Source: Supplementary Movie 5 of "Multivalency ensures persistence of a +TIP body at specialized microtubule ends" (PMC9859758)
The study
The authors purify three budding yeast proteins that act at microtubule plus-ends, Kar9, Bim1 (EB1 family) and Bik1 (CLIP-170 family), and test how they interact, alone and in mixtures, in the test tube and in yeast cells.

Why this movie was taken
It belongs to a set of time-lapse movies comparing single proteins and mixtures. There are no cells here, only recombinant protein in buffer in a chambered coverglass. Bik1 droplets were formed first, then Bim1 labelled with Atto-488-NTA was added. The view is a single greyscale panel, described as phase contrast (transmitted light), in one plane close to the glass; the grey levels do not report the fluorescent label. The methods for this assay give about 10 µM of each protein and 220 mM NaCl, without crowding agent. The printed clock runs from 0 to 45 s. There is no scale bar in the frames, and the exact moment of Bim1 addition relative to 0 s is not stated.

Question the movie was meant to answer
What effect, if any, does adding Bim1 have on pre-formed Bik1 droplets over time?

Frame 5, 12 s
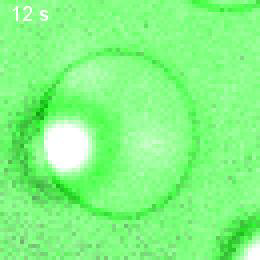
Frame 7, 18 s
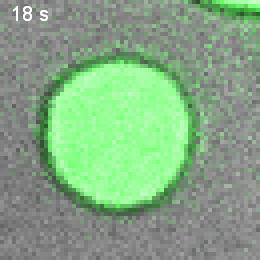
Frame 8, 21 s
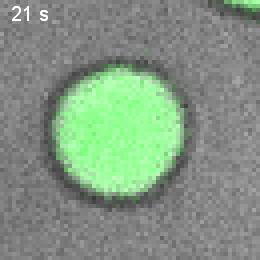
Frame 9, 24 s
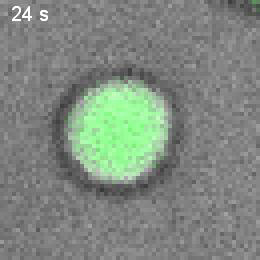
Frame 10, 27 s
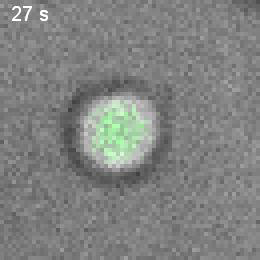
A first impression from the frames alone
Bim1 enters as a guest and the droplet dissolves only after a delay. Seen: the second signal, most likely Atto-488 Bim1, fills the field by 9 s and is clearly concentrated in the droplet at 15-18 s. The outline changes only a few percent between 12 and 18 s, then retreats quickly from 21 s and is gone by 33 s. Established: a ligand can concentrate in a condensate and still destabilise it if it favours scaffold sites in the dilute phase. Inference: Bim1 may have to fill a threshold fraction of Bik1 sites before the network fails, which would give a lag followed by collapse. A changing outer solution (dilution or salt) could also give a lag and is not controlled for in this movie.

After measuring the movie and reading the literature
Labelled droplet shrinks slowly, then steadily dissolves
In one Bik1 protein droplet, label added with Bim1 becomes brighter inside than outside, and the droplet then shrinks slowly at first, faster later, and is gone within about 20 seconds; the movie cannot tell whether an internal filling threshold, Bim1 mixing or a change of buffer sets the timing.

The test that would decide this, buffer without Bim1, is absent from the paper, so what follows describes one droplet, not a cause.

Bik1 forms droplets alone; Bim1 is a partner that keeps it soluble. The first reader saw Bim1 enter as a guest, then a lag, then collapse, and proposed a threshold of filled sites.

Seen: there is no green at 0-3 s; 6 s is black, 9 s nearly white, and 12 s is clipped inside and out, so entry is not timed. By 15-18 s the label is higher inside the droplet. The droplet is gone by 33 s. In this 1 of 1 measurable droplet, 17-20% of the volume is lost between 12 and 18 s, and the area-loss rate climbs about fourfold by 21-24 s before levelling off. The same tracker finds no shrinkage in 3 of 3 droplets from movies without this addition, one of them Bik1 alone.

Against my reading: the only neighbour, cut by the frame edge and shifting, shows no clear retreat until 24 s, which suits a delay as well as it suits drift. The steady late phase rests on four points, and the inner edge fits a straight radius line equally well.

The threshold is untested. Label is clipped through the ramp. Once unsaturated it is flat or falling per unit depth, but that says nothing about the earlier filling. Outside label falls to the display floor during the ramp, so mixing is a simpler timer (inference). Added salt or dilution is uncontrolled, with proteins purified in 500 mM salt. Pelleting at matched 200 mM salt shows Bim1+Bik1 soluble, so Bim1 is sufficient for the end state, not proven as the clock here.

The green may not be only Bim1: Atto-488-NTA binds His tags, and Bik1 may have kept one.

The source paper reports resolubilisation and prints the green-filled droplet; the authors declined further analysis. Extended Data Figs 1, 2 and 10 contain no Bim1-into-Bik1 test. The nearest known result is Kapb2, which enters FUS condensates yet weakens them by favouring the dilute phase, within polyphasic linkage. Bim1's tail binds the Bik1 CAP-Gly domain needed for condensation, so competition is plausible.

Verdict: guest enrichment followed by dissolution is seen in one droplet and is a case of a known kind. What remains new is a single time course. The lag is a ramp in that droplet, its cause is open, and the threshold is neither supported nor excluded.

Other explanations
1) Internal occupancy threshold (first reader), about 12%. For: label is inside before the fast phase; the neighbour also recedes late; Bik1 condensation needs its CAP-Gly domain and QQFF motif, and Bim1's ETF tail binds the same CAP-Gly. Against: the main droplet already loses 17-20% of volume in the supposed lag; label is clipped in the critical window and does not rise once unsaturated. Not excluded.
2) Dilution or salt carried in with the addition drives this dissolution, about 25%. For: proteins were purified in 500 mM salt; no buffer-only control; outside signal changes at the same time. Against: Bim1+Bik1 is soluble at matched salt, so extra salt is not needed for the end state.
3) Pure optical artefact, under 5%. Against: the droplet stays centred and shrinks by two edge measures. Remaining up to 100%: mixtures of these.
Separate caution on label identity, about 25%: some green may be dye moved to Bik1. Atto-488-NTA binds His tags; Methods mention tag cleavage only for Kar9 proteins; the follow-up paper used His-tagged Bik1. Whether Bik1 kept its tag here is not clearly stated.

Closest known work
Nearest: PMC12642399 (preprint, opened). Labelled Kapb2 enters FUS and hnRNPA2 condensates yet raises their saturation concentration; it states that partitioning does not predict the effect. Same principle; different proteins, and the passages read are equilibrium. What is left here is one uncontrolled dissolution time course for Bim1 and Bik1.
PMC9859758 (source, opened): same droplet, enrichment and dissolution shown; no kinetics.
PMC8211317 (opened): polyphasic linkage; suppressor ligands can dissolve preformed condensates.
PMC11782662 (opened): motifs needed for Bik1 condensation and the Bim1-binding CAP-Gly; no Bim1 dissolution test in the passages read.
PMC11082165 (opened): BSA droplets and solvent gradients that favour dissolution; different system.

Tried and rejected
Intra-droplet label against radius at 9-21 s: green is clipped. Label loss read from the shrinking green core: much of it can be thinner path, although falling gain fits better. A strict R2 law: supported by the ring, not by the inner edge. Neighbour as a replicate of early shrinkage: failed, edge-cut and shifting, no clear early retreat; my first draft cited it too strongly. Small bright droplets as evidence of no lag: 1 of 1 visible at 15 s is gone at 18 s, but drift is not excluded. Swelling by Bim1 from the 9 to 12 s radius rise (inner edge 70 to 76 px): not claimed, as illumination changes and fusion is seen earlier.

